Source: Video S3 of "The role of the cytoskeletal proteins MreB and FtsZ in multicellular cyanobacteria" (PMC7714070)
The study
The authors ask how the bacterial cytoskeletal proteins MreB (actin-like) and FtsZ (tubulin-like) relate to cell shape and division in three multicellular cyanobacteria, Fischerella muscicola, Chlorogloeopsis fritschii and Anabaena sp. PCC 7120. They express GFP-tagged proteins from plasmids, and also look at some of these fusions in Escherichia coli.

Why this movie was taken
It is one of three parallel movies, one per cyanobacterial MreB, used to examine the fusion proteins in a foreign host. Here E. coli cells carry gfp-mreB from Anabaena, expressed from the native cyanobacterial mreB promoter. Green is GFP-MreB; no other marker is described. Single panel, epifluorescence microscopy of cells grown overnight at 37 °C. 15 frames; the frame interval and total duration are not stated, and no clock is visible in the frames supplied. Scale bar 2 µm. The exact E. coli strain is not given for this movie.

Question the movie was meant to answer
Where is the GFP-MreB signal in the E. coli cells, what form does it take, and does it change over time or not?

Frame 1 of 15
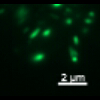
MreB is an actin-like ATPase. In rod-shaped bacteria such as E. coli it forms short, membrane-bound filaments that, in other work, travel around the cell with the wall-synthesis machinery and keep the rod's width even. Here E. coli, which normally has its own MreB, also makes Anabaena MreB fused to GFP. The test is whether this foreign protein forms filaments, patches or aggregates in the host, and whether those structures move. The visible signal fits activity of the cyanobacterial mreB promoter in E. coli, although read-through from the plasmid cannot be excluded, and brightness differs between structures through expression level, focus or both.

At the start, GFP-MreB is concentrated in compact spots and short bars, with no resolved helix, ring or long cable. At half their peak brightness they are roughly 0.3–0.6 µm long and about 0.25–0.4 µm wide. The narrowest are near the resolution limit, so their true thickness is unknown. E. coli is about 1 µm across (PMC7766704), so these are very probably assemblies inside cells and not whole cells; a weak haze between them could be cytoplasmic GFP-MreB or out-of-focus light, and no cell outline is resolved. The length overlaps the roughly 0.5 µm average reported for E. coli's own longer MreB polymers (PMC6052060), but length alone does not show that these are ordered filaments. A bright focus abuts a dimmer body of about 0.6 by 0.4 µm. That could be diffuse protein with a polar accumulation, as misfolded protein often collects at poles (PMC3636022), but the body is small for a cell and may be a second, defocused assembly.

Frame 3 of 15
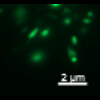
Most GFP-MreB assemblies hold their form over these three frames: the paired bars keep their length, angle and spacing, and the spots neither split, merge nor extend into filaments. The whole group shifts together by about 0.1 µm, which is drift of the sample, not travel of MreB within cells. The sharper paired bar and the single bar keep their brightness, whereas the softer paired bar loses about a tenth of its peak.

The exception is the bright oval deposit below the paired bars, which becomes dimmer, broader and rounder by frame 2 and stays so. Its peak falls by nearly half, yet its summed signal falls by only about 15%, so most of the GFP-MreB is still there, spread over a larger blur. Dispersal into the cytoplasm should fill a cell-sized outline, and this signal does not. More probably the assembly moved out of focus, either because its cell tilted or because the assembly itself moved in depth inside the cell; the frames do not separate these.

The bright focus stays compact, yet lags the drift slightly and so sits about 0.05 µm farther from its dim body. That may be a small tilt, or focus and body may be separate structures, which further weakens the polar reading. Neither change establishes MreB turnover.

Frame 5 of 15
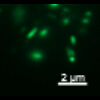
The oval GFP-MreB deposit keeps moving as one intact body. It brightens again in frame 4 and lies parallel to the sharper paired bar; by frame 5 its long axis has turned by about 50°, and it does not follow the drift of its neighbours. Its summed signal stays almost constant meanwhile. Dispersed MreB would have to re-form between single frames, so turning and moving through focus explain dimming, recovery and rotation better than disassembly.

What carries the deposit is open. A loosely attached cell could be wobbling, or the deposit could be tumbling freely inside a cell, since a body about 0.6 µm long could turn in a host about 1 µm wide. The second reading has support from the parallel movie of Chlorogloeopsis MreB in E. coli, where a bright assembly wanders about 1 µm while the glow of the cell around it stays put.

The other assemblies keep their shape and relative spacing as the field drifts about another 0.1 µm. The bright focus follows its dim body again to within about 0.05 µm, so its earlier lag was probably jitter. The softer paired bar and the single spot across from it dim by about 15%, while the sharper paired bar and the single bar do not. Uniform bleaching cannot explain that difference; local focus probably can.

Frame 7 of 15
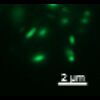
The mobile GFP-MreB assembly swings back into focus intact. Between frames 5 and 6 the broad, soft deposit becomes a narrow, bright bar about 0.6 µm long at half its peak brightness, tips about 20° back toward the angle of the paired bars, and shifts roughly 0.3 µm against its neighbours. By frame 7 it has moved only about 0.07 µm more and is slightly softer. Its summed signal barely changes through the jump, so the protein is repositioned and refocused, not newly added. One abrupt step with full recovery of shape fits random jostling of a solid body, and not gradual polymer growth or directed MreB travel. The jostled body could be a tethered cell or an unanchored assembly inside a cell; a 0.3 µm step fits within an E. coli cell, so the missing outline still matters.

The other assemblies neither move within the group nor remodel. The sharper paired bar and the single bar keep their brightness, while the softer paired bar, the single spot, the distant pair and the bright focus lose roughly a tenth to a fifth. Bleaching should dim all of them alike, so defocus is the likelier cause in those that fade, and MreB loss is not needed.

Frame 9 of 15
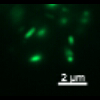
The mobile GFP-MreB assembly keeps jiggling as one solid piece. In frame 8 it moves about 0.15 µm toward the paired bars and tilts more steeply. By frame 9 it has reversed, moving roughly 0.25–0.3 µm relative to its neighbours and lying flatter again. Back-and-forth steps with coupled rotation fit Brownian jostling, of a tethered cell or of an assembly not fixed to the membrane, better than the steady circumferential travel of native MreB at about 10–15 nm/s (PMC7719821), although the unknown frame interval rules out comparing speeds. The assembly also brightens, most strongly in frame 8, and then falls partway back. Bleaching cannot explain a rise, and new synthesis or recruitment of MreB should not come and go with the jumps, so a tilt into better focus is likelier.

The sharper paired bar and the single bar are almost unchanged apart from drift, while the softer paired bar fades by a further tenth or so. In the distant pair, the spot nearer the single bar broadens as it dims and its partner mainly dims. Local defocus explains this uneven fading better than bleaching. Nothing here shows polymer growth, disassembly or exchange.

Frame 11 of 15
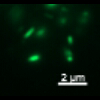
The mobile GFP-MreB assembly has settled, for now, in an orientation that keeps it near focus. Unlike the earlier jumps, it moves by only about 0.05 µm relative to its neighbours over these two steps and keeps nearly the same angle, length and width. It brightens by about a tenth in frame 10 and loses part of that in frame 11, with no matching change in outline. That small rise and fall fits slight tilting through focus and gives little support for recruitment of MreB. A body that stops wandering could be a cell pressed against the surface or an assembly that has lodged inside its cell.

In the pair farthest from the mobile assembly, the spot nearer the single bar softens into a faint haze by frame 11 while its partner stays more distinct. Uniform bleaching cannot explain that difference; local tilt or defocus probably can, although partial dispersal of MreB remains possible. The softer paired bar and the single spot lose about a fifth of their peak while the sharper paired bar and the single bar lose only about 5%, again uneven. The sharper bars and the bright focus keep their form, so these GFP-MreB structures still look static.

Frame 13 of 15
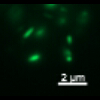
The mobile GFP-MreB assembly keeps rocking slightly and stays in one piece. It dims by about a quarter and softens in frame 12, then partly recovers in frame 13 at a slightly steeper angle and with nearly the same length. Relative to its neighbours it shifts by less than about 0.1 µm. A dip and partial recovery within two frames fits tilt through focus, and not steady recruitment or loss of MreB. Whether its cell rocks or only the assembly does is still unresolved.

In the pair farthest from the mobile assembly, the partner spot now blurs too, and the two merge into one faint haze. Their sequential blurring favours a cell tilting or leaving focus over dispersal of a single deposit, although dispersal cannot be ruled out. The softer of the paired bars also fades and spreads slightly, while the sharper bar, the single bar and the bright focus keep their form and spacing as they drift together, now dimming by several percent. GFP-MreB shows no resolved filament growth or travel.

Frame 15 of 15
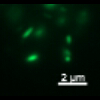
The E. coli cells end the movie with most of their GFP-MreB still in compact, stable assemblies. The sharper paired bar and the single bar keep their length and angle as the group drifts less than 0.1 µm. The mobile assembly stays bright and unchanged in shape, holding nearly still in frame 14 and then slipping about 0.1 µm past its neighbours in frame 15. The bright focus dims and shifts about 0.05 µm sideways against its dim body, mostly in frame 14. That again suggests jitter, tilt or two separate structures, and is too small to show MreB travel. The softer paired bar and the distant pair fade further, probably through defocus with some bleaching.

Over the whole movie, no filament visibly grows or circles a cell. The sharper bars lose only about a fifth of their peak, while the softer paired bar loses about two thirds, so uneven focus accounts for more of the fading than bleaching does. Anabaena MreB may form inert aggregates or stable polymers here, perhaps because it couples poorly to the host's wall-synthesis machinery. The one assembly that wanders could be riding on a loose cell or could be unanchored inside its host. Slow turnover within an assembly would be invisible, and the unknown interval limits any claim of stasis.

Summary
MreB is an actin-like ATPase that, in other work, forms membrane-bound filaments guiding wall synthesis in rod-shaped bacteria. Here E. coli makes Anabaena GFP-MreB from a plasmid carrying the cyanobacterial promoter, and the signal fits use of that promoter by the host. From frame 1, the protein is gathered in spots and short bars about 0.3–0.6 µm long at half their peak brightness, and one bright focus abuts a dimmer body. Through frame 15, the sharper paired bar, the single bar and that focus largely keep their form while the sample drifts about 0.5 µm in total.

One assembly behaves differently. It blurs in frame 2, turns by about 50° between frames 4 and 5, jumps about 0.3 µm and sharpens in frame 6, reverses direction between frames 8 and 9, then largely settles. Its summed signal stays within about a fifth throughout, so it moves as one piece. Either its host cell is loosely attached, or the assembly is unanchored inside its host. The softer paired bar and the pair of spots farthest from it fade and blur progressively from the first frames onward. The sharper bars hold their brightness until about frame 9 and lose only about a fifth by the end, so defocus explains the uneven fading better than bleaching alone. No filament visibly grows or circles a cell.

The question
The movie answers partly. GFP-MreB forms compact spots and short bars, with a weak haze between them; frame 1 shows this best. No helix, ring or long cable is resolved. The assemblies are much narrower than an E. coli cell, about 1 µm across (PMC7766704), so they very probably lie inside cells. Without a cell outline, placement at the pole, membrane or cell interior remains unproven.

The best-focused assemblies look static in frames 1, 5, 9, 11 and 15. The turning assembly in frames 2–9 is better explained by movement of a solid body than by MreB remodelling. In the parallel Chlorogloeopsis MreB movie, an assembly wanders about 1 µm while the glow of its cell stays put, so movement within the cell is a real possibility here too. Stasis holds only for visible form and position: the interval is unknown, and turnover within an assembly would not show.

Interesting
1. The bright focus beside a dim body may hold two GFP-MreB pools, assembled and diffuse, with the focus at a pole (low confidence). The body is only about 0.6 by 0.4 µm, so it may instead be a second, defocused assembly. A membrane dye, an aggregate marker such as IbpA, photobleaching recovery and the MreB inhibitor A22 would help separate these.

2. The bars match the length of E. coli's own longer MreB polymers, about 0.5 µm on average (PMC6052060), and in the parallel Fischerella and Chlorogloeopsis MreB movies similar bars occur, with diffuse cell glow around many of the assemblies. They may be short polymer bundles or aggregates (low to moderate confidence that they are polymers). Phase contrast, an empty-vector control, a GFP-only control and electron microscopy would test this.

3. One assembly moves and turns while its neighbours stay put. It may be detached from the membrane and tumbling in the cytoplasm, or its whole cell may be wobbling (neither favoured). Its brightness swings without lengthening fit tilt through focus (moderate confidence) better than MreB recruitment. Z-stacks of immobilised cells with a membrane dye and a second, constant fluorescent marker would distinguish these.

